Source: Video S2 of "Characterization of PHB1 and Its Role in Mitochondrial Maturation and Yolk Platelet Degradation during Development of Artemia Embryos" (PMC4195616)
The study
The authors cloned PHB1 from Artemia parthenogenetica, followed the protein as encysted embryos resume development, and reduced it by RNA interference. Double-stranded RNA (dsRNA) was microinjected into adult females carrying oocytes in the oviducts; the females were then kept under conditions in which they release swimming larvae (nauplii) rather than cysts.

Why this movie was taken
It shows live nauplii released by adults injected with PHB1 dsRNA (1 µg). A separate companion movie, Video S1, shows nauplii from control adults injected with GFP dsRNA; it is not part of this file. This is a single-panel view with no fluorescent marker described: the nauplii are dark shapes in a bright, round field. The GFP dsRNA is only a control sequence, not a label. Frames are 160 by 120 pixels; about half of the 920 frames are distinct. Frame interval, playback speed, magnification, scale and the exact age of the nauplii in the movie are not given.

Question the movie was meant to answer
How do nauplii from PHB1 dsRNA-injected adults move and behave?

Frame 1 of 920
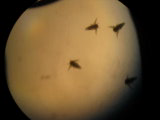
These brine shrimp larvae were depleted of PHB1 before release, by dsRNA given to their mothers, and all four clear nauplii have reached a swimming body form. Each has a broad head end, a tapering trunk, and slender limbs spread from the head, most likely the second antennae. In Artemia nauplii generally, these antennae are the main oars: muscles sweep them back in a power stroke, then they fold forward with less drag. Beating takes a steady ATP supply, fuelled early on by maternal yolk, which probably contributes to the opacity of the trunks here.

In other animals PHB1 joins PHB2 in ring complexes in the mitochondrial inner membrane, which support cristae and respiratory chain integrity. Losing it could therefore starve the swimming muscle of ATP, or disturb earlier development of muscle, nerve or limb. The movie tests the outcome, locomotion, and cannot by itself separate these causes or show how far PHB1 fell.

At this resolution the larvae show no gross loss of body plan, so any defect may lie in how the limbs are driven. They are spaced apart and face different directions, with antennae extended, but one frame cannot tell a paused larva from one caught mid-stroke.

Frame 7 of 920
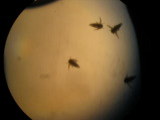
At least two PHB1-depleted larvae are actively rowing, so their antennal muscles can still contract and relax under nervous control. The larva nearest the field edge in the upper pair sweeps both antennae back toward its trunk together, then swings them partway forward again, as in a power stroke followed by recovery. The paired timing suggests that left-right motor coordination survives, at least for this beat. This larva gains only a fraction of a body length.

Its neighbour moves headfirst by perhaps a third to half a body length and turns slightly while both antennae sweep back, one ending closer to the trunk. Unequal strokes could help it steer, although flow from the nearby swimmer could also turn it.

The central larva draws its antennae back a little and then holds them, while the outermost larva barely changes. Both could simply be pausing. Complete ATP failure or paralysis is therefore ruled out in the rowers, but weaker or less sustained beating is not.

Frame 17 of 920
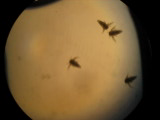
The central PHB1-depleted larva now shows that it was only between strokes: its antennae swing out and forward from their folded position, then one starts to draw back. Its trunk hardly moves, beyond a small shift of the whole view, so this limb movement yields almost no travel.

In the upper pair, the larva near the field edge reaches forward, sweeps both antennae back and begins recovering them, turning and advancing by less than half a body length. Its neighbour brings its antennae forward over the same interval, so each larva probably follows its own motor rhythm. Yet the neighbour still glides headfirst and turns. Coasting from its earlier stroke or water moved by the other's stroke could explain this, and the two end nearly head to head.

The outermost larva stays almost still. Cyclic antennal drive therefore persists in three larvae, with modest propulsion; whether that reflects weak muscle power, slow beating or normal variation needs more strokes and the control.

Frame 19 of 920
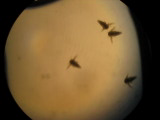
Over this very short interval the larva near the field edge in the upper pair continues its recovery stroke: one antenna, which had trailed back beside the trunk, swings out to roughly a right angle with the body, while its partner barely changes. In nauplii generally, muscles bring the antenna forward to reset the oar, folding its setae to cut drag. The trunk turns slightly and the head edges forward, perhaps a reaction to this uneven swing, since at larval scale viscosity quickly damps coasting.

The central larva's antenna that had started back now straightens forward again, so that backward movement was probably a brief partial stroke or a bend of the limb. Its body gains no ground. In the neighbour, one antenna draws slightly toward the trunk, possibly beginning a power stroke.

The outermost larva shows no clear beat. Limb resetting thus persists in these PHB1 dsRNA offspring, but two frames cannot give a stroke rate.

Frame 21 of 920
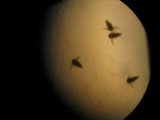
The two upper larvae have come into very close contact or overlap at the head, and the neighbour pivots strongly as they meet. Measured against the central and outermost larvae, which shift only with the view, its tail swings through a wide arc while its head advances slightly, turning the body by about a quarter of a right angle. Its antennae mostly turn with the trunk and draw back only a little, so this may be a weak power stroke, a push from the other larva's limb, or flow between them; deliberate steering cannot be shown.

The larva near the field edge advances headfirst by less than a quarter of a body length. One antenna stays roughly perpendicular to its trunk, while the other is lost against its neighbour, so its stroke phase is unclear.

The central and outermost larvae hold their antennae nearly still. Movement among these PHB1 dsRNA offspring remains uneven, but contact now confounds the pair's motion as a measure of swimming strength.

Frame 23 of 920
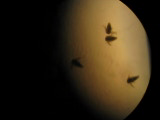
The two upper PHB1-depleted larvae are now both rowing at close quarters, so strokes continue despite the encounter. In the larva nearer the field edge, the visible antenna sweeps from nearly perpendicular to obliquely backward, a power stroke, and the body advances by about a third of a body length. It also shifts sideways, the way its neighbour is heading, so the neighbour is probably pushing it directly or through the water.

The neighbour draws both antennae back relative to its trunk, one lying closer to the body, and pivots again by roughly a third of a right angle. It turns toward the more retracted antenna, whereas a stronger stroke there should turn it away. Drag from the passing larva is therefore a better guess than steering. A narrow gap now separates them, so any contact was brief.

The central larva draws one antenna slightly back without travelling, though shading there makes this less certain. The outermost stays still.

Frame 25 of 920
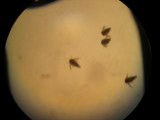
The neighbour in the upper pair keeps pivoting in the same direction, by about half a right angle, while the central and outermost larvae shift only with the view. Its inner antenna, in the gap between the two animals, seems to draw modestly back as its outer one swings slightly forward. A backward push on that side would turn the head the way it goes, so uneven rowing now explains the turn better than it did in the last note. The antenna could equally be pressing against the other larva, and its ownership is not certain.

The larva nearer the field edge is displaced by about a quarter of a body length and turns less, leaving the pair almost parallel. Its trunk and visible antenna look shorter, probably because it is tilting out of the plane.

The central larva's antennae now lie swept back toward its trunk, completing a slow power stroke under way since the last note, yet it gains no clear ground. Its rowing muscles are therefore working too, even though only the interacting pair shows vigorous movement. The outermost larva still holds its antennae spread.

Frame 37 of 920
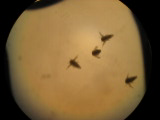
The central larva now beats its antennae repeatedly without travelling: they swing forward three times with two returns toward the trunk between, ending forward. With each forward swing its body rocks back by less than a tenth of a body length, and each return restores it. Strokes this quick fall almost at the limit of what the movie samples, so some could be missed. Repeated cycling makes pausing or loss of motor rhythm a poor explanation for its lack of progress. More likely each stroke yields little net thrust, perhaps because it is small or weak or because setae fail to spread and fold between power and recovery; setae are unresolved. The rocking argues against a trunk held firmly to the substrate.

In the pair, the larva nearer the central one pivots tail-up, foreshortens as it probably tilts, then turns back while sweeping its antennae rearward, travelling about one body length. Its companion swings both antennae forward in recovery and drifts sideways, probably drawn by its flow. The outermost larva stays still. Thrust thus varies widely among these PHB1 dsRNA offspring, and beating alone does not guarantee swimming.

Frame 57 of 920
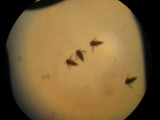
The central PHB1-depleted larva now shows why its beating gains so little ground: as its antennae sweep back its body edges forward by roughly a tenth of a body length, and as they swing forward again it slips back to where it began. Some slip is normal for nauplii in viscous water: copepod and barnacle nauplii also move backward on recovery, by 10 to 40% of the power stroke's distance in one copepod [PMC3480368, PMC7671147]. What stands out here is that recovery first undoes almost all the gain, as it would if strokes were small or setae folded poorly. Its next sweeps carry it further and turn it, for about a quarter of a body length overall, though the neighbour arriving alongside may be helping.

That neighbour levels out of its tilt and travels over a body length while pivoting strongly, its antennae staying mostly swept back, so brief or small strokes or flow probably drive it. The upper larva completes one paired beat, starts another unevenly, and advances nearly a body length. Effective propulsion therefore survives in some larvae, while the outermost still shows no clear beat.

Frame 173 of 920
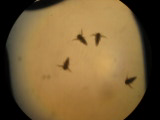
Two of these PHB1-depleted larvae are now swimming in tight loops, so their antennae can sustain useful thrust but drive the body unevenly. Both advance headfirst and turn clockwise in our view: the neighbour completes nearly a full circuit and the upper larva about one and a quarter, on paths roughly two body lengths across. Each covers about five and a half body lengths, but slowly, as its antennae drift through each sweep over several frames. They keep turning even when a body length or more apart, so earlier notes gave contact and mutual flow too much weight. The outer antenna probably pushes harder, from unequal muscle, nerve drive or setae. Looping is not in itself abnormal, since nauplii in the companion control movie also circle, some clockwise and some counterclockwise, but they travel about three times as far per frame.

The central larva pivots about a right angle the other way, mostly early as the others leave, then holds its place with small limb shifts. Together with the stationary outermost larva, this argues against a current sweeping everyone around. Propulsion differs strikingly between individuals, perhaps reflecting uneven PHB1 loss.

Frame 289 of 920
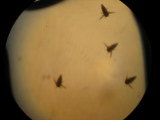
The central PHB1-depleted larva is now swimming: it travels headfirst about one and a half body lengths on a fairly straight path, with slight wobbles in heading. Its recovery stroke therefore does not always cancel its power stroke. Its antennae shift by small amounts from one distinct image to the next, too fast for the movie to count, so a tiny surplus of thrust probably accumulates over many small beats. It covers only about a third of the distance of the two looping larvae.

Those two keep turning clockwise, each through rather more than half a circle, over roughly four to five body lengths. The upper larva of the earlier pair takes about 16 frames per beat and so gains something like half a body length or more each time: its strokes work, but they come slowly. Their arcs are wider than before, and the turning persists as they separate to nearly three body lengths, which further weakens mutual flow as its cause. A left-right imbalance in stroke would explain it, as would ordinary circling of the kind control nauplii show.

The outermost larva holds the same place and antennal posture throughout, so a pause looks less likely than paralysis, adhesion or death.

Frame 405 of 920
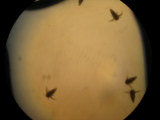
The looping PHB1-depleted larvae keep swimming clockwise: the one still fully in view turns through about three quarters of a circle and ends heading toward the field edge again. The pair converge, run almost parallel, then separate as the other moves mostly out of view. Their trunks stay distinct throughout, so each can be followed, and the larva left in view is the upper one of the earlier pair. Sustained turning before and after that encounter again favours each larva's own stroke over contact as the cause.

The central larva advances just over one body length and turns clockwise by about half a right angle, with a late wobble back. Having earlier turned the other way, it probably varies the balance between its antennae instead of having a fixed bias.

A fifth larva enters headfirst and covers over one body length between late views, fairly straight, showing that effective thrust and short straight runs remain possible. It reaches the outermost larva, which does not visibly respond, strengthening the case for paralysis, adhesion or death.

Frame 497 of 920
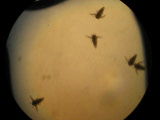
The looping PHB1-depleted larvae keep rowing with a persistent turning bias. The one fully in view swims headfirst through slightly more than half a clockwise circle, covering about four body lengths at roughly one beat per 13 frames, while the other turns clockwise as it re-enters. They do this well apart, so the turning belongs to each larva's own stroke. The central larva advances just over one body length with only a slight net turn, so its propulsion remains several times less effective.

At the edge, the fifth larva swims headfirst into the outermost one and swings its trunk widely, while the outermost larva shifts about one body length sideways and tailward with little change of visible antennal posture. Their heads then stay in contact. The swimmer is probably pushing a passive neighbour. Because the outermost larva slides when pushed, firm adhesion no longer explains its stillness; paralysis, death or prolonged quiescence remain possible.

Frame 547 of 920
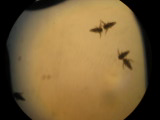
The PHB1-depleted larvae keep producing thrust, but contact turns much of it into rotation. The two looping larvae converge head to head and then pivot clockwise together, one through about a right angle and the other less than half that, with little further travel. Their antennae still change phase, sweeping back and then spreading again in the one nearer the upper edge. Rowing therefore continues while opposed, slightly offset pushes probably cancel forward motion and leave a turning couple; this need not mean loss of bias or deliberate grasping.

At the field edge, the larva with its head against its neighbour swims and turns clockwise, shunting that neighbour nearly a body length inward. The neighbour's visible antenna holds almost the same extended posture, strengthening the reading that it is a passive, non-adherent larva, though paralysis and death remain indistinguishable.

Away from both pairs, the once central larva, now isolated near the opposite edge, swims headfirst about one and a half body lengths, curving clockwise through roughly two thirds of a right angle without contact. This is its best progress so far, so its weak propulsion is not fixed, and turning needs no partner.

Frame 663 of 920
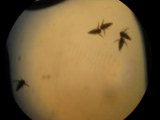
Contact still turns thrust into rotation, and this coupling now looks durable. The head-to-head larvae first tip back slightly, then pivot together clockwise by about half a turn, nearly swapping places with only modest net travel. Their antennae change position, so rowing probably powers the turn through opposed, offset pushes. Staying head to head throughout also makes snagged antennae or setae plausible, though these are unresolved; active grasping is not shown.

In the other joined pair, the tailward larva alternately spreads and sweeps back its antennae, driving its neighbour about one and a half body lengths. The neighbour rotates by most of a right angle while its visible antenna keeps nearly the same angle to its trunk, strengthening the case that it is passive.

The isolated larva turns clockwise by about a right angle but advances only about one body length, with most turning early. Its turning bias therefore needs no partner, and PHB1 dsRNA offspring can still row but often cover little ground.

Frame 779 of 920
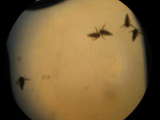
The head-to-head PHB1-depleted larvae keep turning their thrust into rotation, pivoting clockwise through slightly more than another half turn with almost no net travel. Their antennae still change posture, and most of the turn comes early. The later slowing could mean weaker or less well-opposed strokes. Such prolonged contact favours snagged antennae or setae over chance collision, though neither is resolved.

In the other pair, the active larva swings clockwise by almost half a turn, shunting its neighbour about one body length toward the field edge. The neighbour rotates by most of a right angle with its visible antenna still fixed relative to its trunk, as expected of a passive body. Their trunks finally part, but an antenna still seems to bridge them.

The isolated larva turns modestly counterclockwise, then repositions its antennae with almost no progress, ending with one extended and the other folded. The last note's clockwise bias is therefore not fixed in this animal; variable left-right drive fits better.

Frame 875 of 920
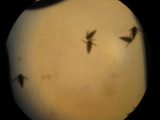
The head-to-head PHB1-depleted larvae are still turning thrust into rotation. They hardly pivot at first, then swing clockwise, mostly late: one turns through more than a right angle, the other about a right angle, and the pair drifts roughly one body length. The turn picks up again as their antennae change posture, so the last note's slowing was not lasting fatigue. Early on their heads draw slightly apart and close again more than once, with antennae still reaching across the narrow gap, and later their trunks bend from nearly straight to a clear angle. Separating and yet not parting suits a flexible tangle of limbs better than a rigid bond.

At the edge, the active larva swings counterclockwise by almost a right angle, tethered by an antenna that visibly spans to its neighbour, until its head reaches its neighbour's trunk. The neighbour shifts slightly and keeps its posture, still passive. This reversal argues against a fixed clockwise bias.

The once central, now isolated larva repeatedly moves its antennae, first unevenly and later more as a pair, but barely travels. Its motor rhythm therefore persists without useful net thrust. Another larva partly enters the field.

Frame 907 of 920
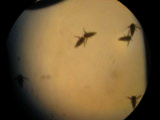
The PHB1-depleted larvae still beat their antennae, but how far each beat carries them varies widely. The once central, now isolated larva swings both antennae together from swept back to spread at least twice, yet its body holds station. Its motor rhythm and left-right pairing therefore work, while net thrust is nearly zero. The larva entering at the field edge makes the contrast: it drives most of a body length headfirst with antennae swept back, then slows as they swing forward, without visibly slipping back, so its recovery stroke probably costs less drag.

In the head-to-head pair, one larva pivots clockwise quickly by about half a right angle, then the other follows by less, with wobbles. This uneven turning again suits a flexible tangle. The edge pair stays joined: the active larva only rocks and its neighbour remains passive.

The spread between animals could reflect uneven PHB1 loss, but weak muscle, poor setae and ordinary variation remain alternatives.

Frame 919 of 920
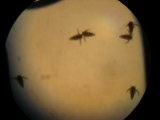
The last views leave these PHB1-depleted larvae with working antennal rhythms that give very different returns. The recently entered larva near the field edge swims headfirst and nearly straight for more than half a body length, its antennae spreading and sweeping back again. It never visibly slips backward, so its recovery strokes still waste little thrust. The isolated larva shifts its antennae but only tilts its trunk slightly.

The head-to-head pair turns clockwise in sequence: one larva pivots by roughly a quarter of a right angle, then its partner follows late by about as much, while sweeping its antennae back. Such staggered turning suits separate strokes acting through a flexible tangle. In the edge pair, the active larva beats its free antenna and rocks against its still passive neighbour.

Overall, loss of rowing is not universal. Even the free swimmer here covers only about a tenth of a body length per two frames, against about three tenths in nauplii of the GFP dsRNA control movie, if both play at the same rate. Slow beating, weak strokes in one larva, lasting contact and one passive animal are the notable features. Low ATP, weak muscle, poor setae, age and handling remain possible causes.

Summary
Artemia nauplii swim by rowing their second antennae: a backward power stroke, then a folded, lower-drag recovery, all paid for with ATP. In other animals PHB1 supports the mitochondrial inner membrane [PMC3493444], so its loss could weaken this drive, though the movie shows only locomotion. These larvae have a normal gross body plan (frame 1), and two row clearly by frame 7. By frame 37 the central larva beats repeatedly without travelling, rocking back on recovery (frames 25 to 57). Two others swim in clockwise loops (frames 57 to 497), beating slowly but gaining roughly half a body length or more per beat. The central larva creeps to the opposite edge, with its best progress by frame 547, then becomes the isolated larva that beats almost in place (frames 779 to 919). The outermost larva holds one posture until a fifth larva reaches it and shoves it (frames 405 to 497); those two stay joined to the end. The two looping larvae meet head to head by about frame 513 and also stay together, pivoting. A newcomer swims nearly straight (frames 907 to 919).

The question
PHB1 dsRNA offspring can row, often with paired antennae, but they swim slowly and unevenly. The best swimmers cover about 0.1 body length per two frames, against a median of about 0.3 in the companion GFP dsRNA movie (middle half 0.25 to 0.39). Over 20 frames, clear control tracks end about 2.5 body lengths away, and these larvae about 0.4, rarely more than 1. Control nauplii shift their antennae strongly between almost every distinct image, cross the field quickly and often tilt or roll out of the plane; these larvae stay nearly flat after the first frames, as if near the bottom. So the pattern is slow locomotion, with small ineffective strokes in one larva and one apparently inactive animal, without general paralysis. The comparison assumes both movies share scale and playback rate, which similar body lengths and the same marks in the optics support only for scale. It rests on one movie and a few larvae each. Knockdown level, age and real time are missing, so PHB1 loss fits as the cause but the mechanism is not shown.

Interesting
1. Two kinds of weak swimming appear. The loopers beat slowly, about once per 13 to 16 frames (frames 171 to 499), yet each beat carries them well, which points to a low rate of drive or energy supply. The central larva makes quick, small strokes and gains little (frames 25 to 57 and 173 to 289). Slipping back on recovery is itself normal in other nauplii [PMC3480368], so only its size is notable. Confidence: moderate for the contrast, low for the cause; the control beat is too fast for the movie to count. Test with high-speed imaging of stroke rate, amplitude and setae, plus muscle ATP and mitochondrial ultrastructure.

2. Circling is mostly clockwise (frames 57 to 497), but later counterclockwise turns (frames 663 to 875) argue against a fixed bias, and control nauplii circle in both directions. Circling is therefore probably ordinary swimming, slowed down. Confidence: moderate. Test by tracking many larvae of both groups in deep and shallow chambers.

3. Two pairs stay joined for hundreds of frames (frames 411 to 919 and 513 to 919), one with an antenna visibly spanning the gap (frames 843 to 851), whereas control trunks touch for about 18 frames at most before parting. Setae may snag, cuticle may be sticky or incompletely shed, or slow larvae may simply be too weak to pull free. Confidence: high for contact, low for mechanism. Test with electron microscopy of antennae and by comparing contact times at matched density.

